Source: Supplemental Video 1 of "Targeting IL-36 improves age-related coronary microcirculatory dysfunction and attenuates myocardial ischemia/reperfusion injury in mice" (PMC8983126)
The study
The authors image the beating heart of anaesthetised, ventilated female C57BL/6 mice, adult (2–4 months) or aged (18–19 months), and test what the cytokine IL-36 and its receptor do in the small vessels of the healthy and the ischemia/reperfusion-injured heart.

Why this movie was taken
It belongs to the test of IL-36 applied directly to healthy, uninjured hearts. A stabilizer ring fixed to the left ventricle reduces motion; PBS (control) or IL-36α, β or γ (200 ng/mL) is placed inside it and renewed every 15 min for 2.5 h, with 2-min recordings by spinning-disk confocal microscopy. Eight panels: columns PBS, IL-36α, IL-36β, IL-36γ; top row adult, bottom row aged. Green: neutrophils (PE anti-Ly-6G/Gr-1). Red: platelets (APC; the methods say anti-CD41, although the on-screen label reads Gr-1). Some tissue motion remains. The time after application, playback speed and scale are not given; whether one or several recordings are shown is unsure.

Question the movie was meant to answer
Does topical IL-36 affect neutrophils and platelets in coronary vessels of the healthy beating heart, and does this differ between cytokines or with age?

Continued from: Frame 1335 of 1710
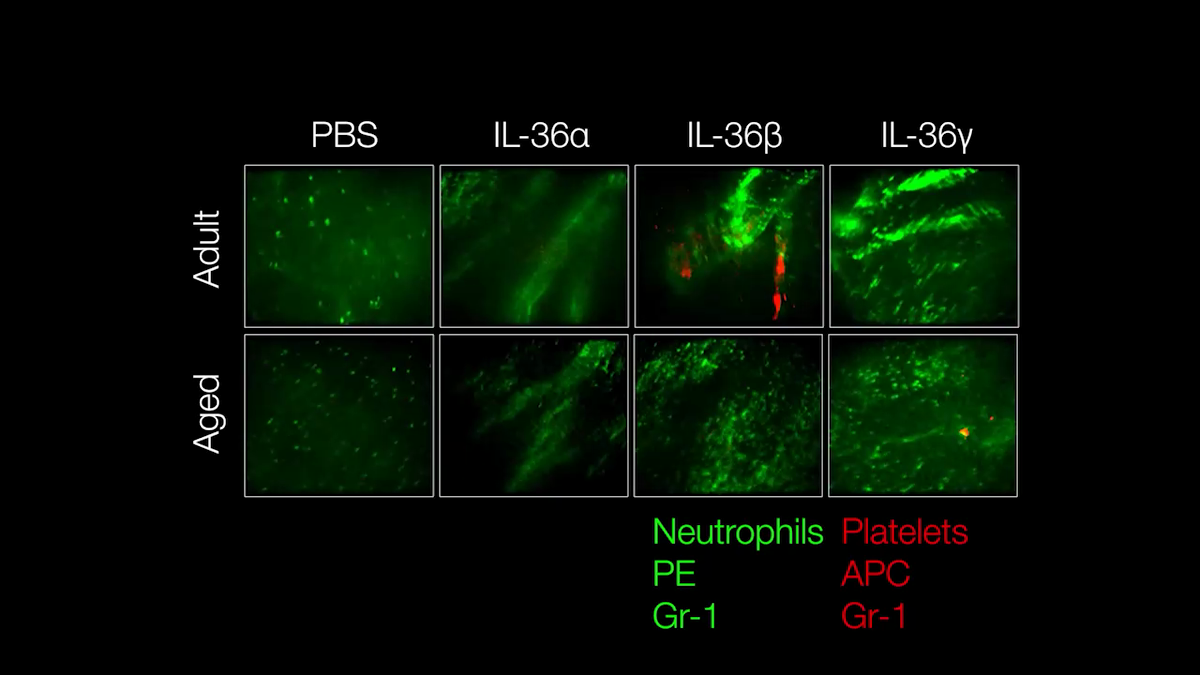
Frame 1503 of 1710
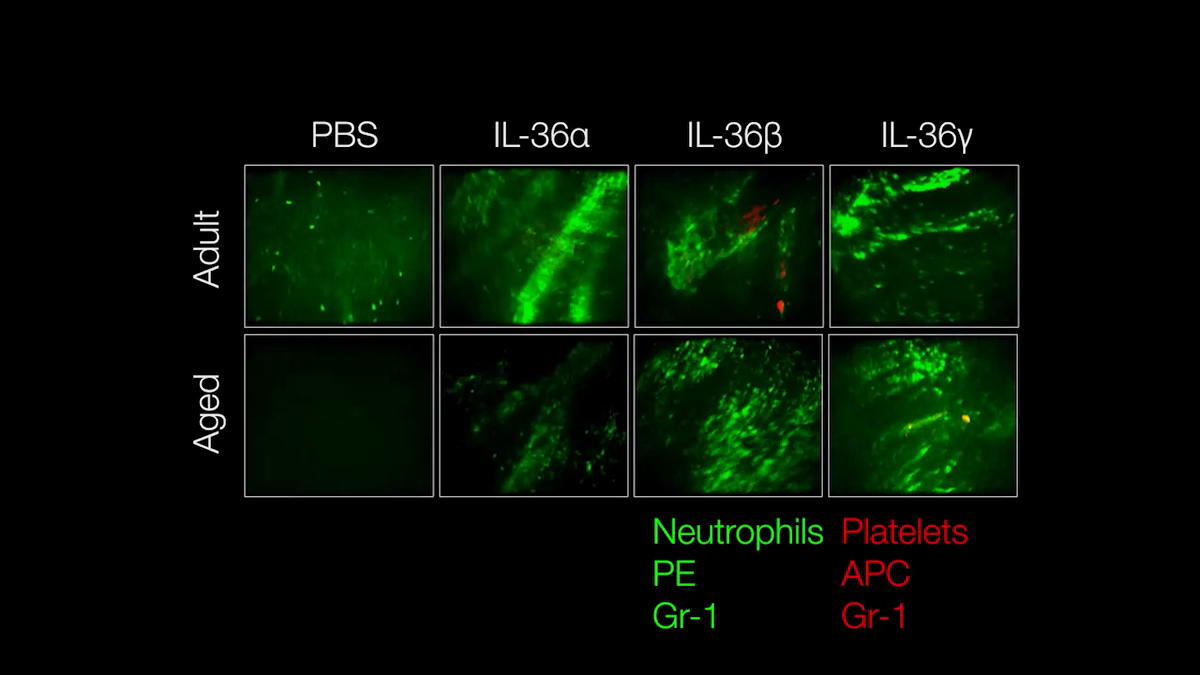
Neutrophils and platelets in the aged γ heart now appear together along one narrow track leading toward the persistent focus, where other views showed mostly a neutrophil track or a platelet string. This supports a shared small vessel, with the mixed microthrombus probably at or near one end; obstruction is plausible, but flow is unseen. The focus stayed in view while its shape and neutrophil overlap varied.

Platelets in the adult β heart appeared as a nearly bare deposit, almost vanished, then returned interleaved with neutrophils, and now show as a small patch by the upper arm. In the straight vessel, neutrophils twice formed two rows while the lowest clump was hidden; its reappearance in place suggests thrombus between adherent cells.

Aged β platelet streaks came back several times at their usual positions, with dim neutrophils and once with sharp ones, and are absent now. That again favours platelets held in capillaries and argues against a fixed difference in depth. The aged PBS field is now nearly dark, probably out of focus rather than emptied. These recordings are replaying, so the adult γ spot's return adds no new support for retention.

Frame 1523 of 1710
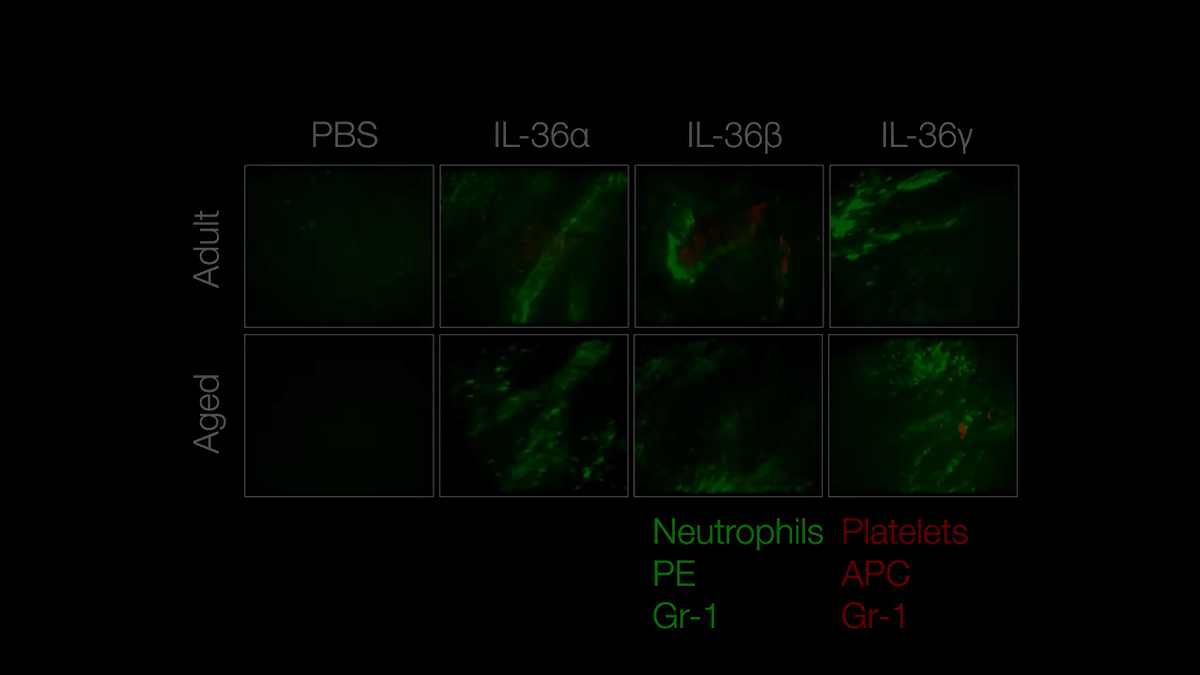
Neutrophils and platelets keep their places through this interval. The final dimming is a fade of the whole movie, labels included, so it does not mean that cells detached or thrombus dissolved.

In the adult β heart, platelets interleaved with the neutrophil mass, then only neutrophils showed. A mixed patch appeared by the upper arm, followed by a nearly bare platelet deposit with bulky clumps in the straight vessel. Even in the fade, platelets bridge the curved neutrophil margin and upper arm. This sequence again fits wall motion sampling one retained deposit at different depths.

Separate neutrophils reappeared twice in the aged PBS heart between dark views, supporting my reading that its field was out of focus rather than emptied.

The aged γ focus changed from mixed to platelet-dominated and then to small pieces, with a neighbour beside it. The shared track leading toward it did not clearly return, so that connection rests on few views. Aged β neutrophils sharpened twice without clear platelet streaks, as in many earlier views between streak sightings. All eight hearts are repeating earlier recording, so the ending does not extend how long any cell or clump has been seen to stay.

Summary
The outer ventricular wall's venules and capillaries carry neutrophils and platelets between cardiomyocytes; mouse heart capillaries are about 4 µm wide [PMC8067837], so neutrophils must deform to pass. Each panel is one short recording that repeats: adult PBS after about 422 movie frames, adult γ 550, aged PBS 706, adult α 831, aged α 837, aged γ 843, adult β 918 and aged β 945. Only the first pass is evidence; by about frame 1130 every heart is replaying. Loading was already present at the first view (207), so the movie shows retention within one recording, not recruitment. Neutrophils in cytokine-treated hearts packed broad tracts, probably venules, and dotted the surrounding muscle, probably in capillaries. PBS neutrophils stayed separate, though more numerous in the aged heart (207, 487).

Platelets in the adult β heart formed a large deposit bordered and interleaved by neutrophils (487, 963), with clumps in a nearby straight vessel (695). A small aged γ focus was in every view examined of its recording. Aged β platelet streaks recurred at fixed positions in roughly a tenth of views (271, 844, 1018), among sharp and blurred neutrophils alike. Peak platelet area in adult β and aged γ did not rise across the recording, so the beating wall moving through focus explains the changes better than thrombus growth or dissolution. Flow was not visible, and elapsed time is unknown.

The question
The movie answers partly. Neutrophils are denser with all three cytokines than with PBS at both ages: in the sharpest tenth of views, about 27 discrete cells in adult PBS and 57 in aged PBS, against roughly 77–156 with cytokine, where packed tracts are undercounted. Platelet deposition is less uniform: extensive in adult β (487, 963), focal in aged γ, capillary streaks in aged β, a small recurring spot in aged α (505, about 15% of views) and in adult γ. A mid-field speckle is more frequent in adult α (about 9% of views) than in either PBS heart (under 2%), but its similar mid-field position in these hearts leaves background possible. Age raises baseline neutrophil presence, but a consistently stronger cytokine response with age is not shown; adult β has the largest platelet deposit. The adult PBS recording also appears as the adult sham in the paper's second movie, and the aged PBS field matches its aged sham, so those controls are not independent. With one field per condition, shifting focus, and no pre-treatment view, ranking cytokines or ages is unsafe.

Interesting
1. Neutrophils often border a platelet-rich interior in the adult β heart (658, 963, 1011). Wall-adherent leukocytes may anchor or seed thrombus. In the same group's injured hearts, microthrombi formed mainly in capillaries rather than larger vessels [PMC10518412], so a deposit in what looks like a broad vessel would be unusual. The arrangement is moderately sure; its cause is a guess. Endothelial labelling, cardiac-gated z-stacks and neutrophil depletion would test it.

2. Neutrophil loading and platelet deposition do not scale together: adult γ has densely packed neutrophils but only a tiny recurring platelet spot, whereas adult β has both (207, 695). Platelet capture may need a further signal, such as von Willebrand factor, P-selectin or neutrophil extracellular traps. IL-36γ alone did not raise ICAM-1 on cultured human skin endothelium but amplified TNF's effect [PMC7192413], so a co-signal is plausible for adhesion too. Confidence is low to moderate, given single fields. Replicate hearts, dose matching, and staining or blockade of these factors would help.

3. Neutrophils probably occupy both venules and capillaries, including parallel files in the aged γ heart (1103, a replay of about 260), and aged β platelets probably sit in capillaries among them. Which limits perfusion is open: in mouse hearts after ischemia/reperfusion, microthrombi rather than neutrophils appeared to be the main cause [PMC6803816]. Confidence is moderate for two compartments, low for mechanism. Flow tracers, vessel labels, integrin blockade and a specific Ly-6G antibody could separate them, since Gr-1 antibodies can also bind Ly-6C.

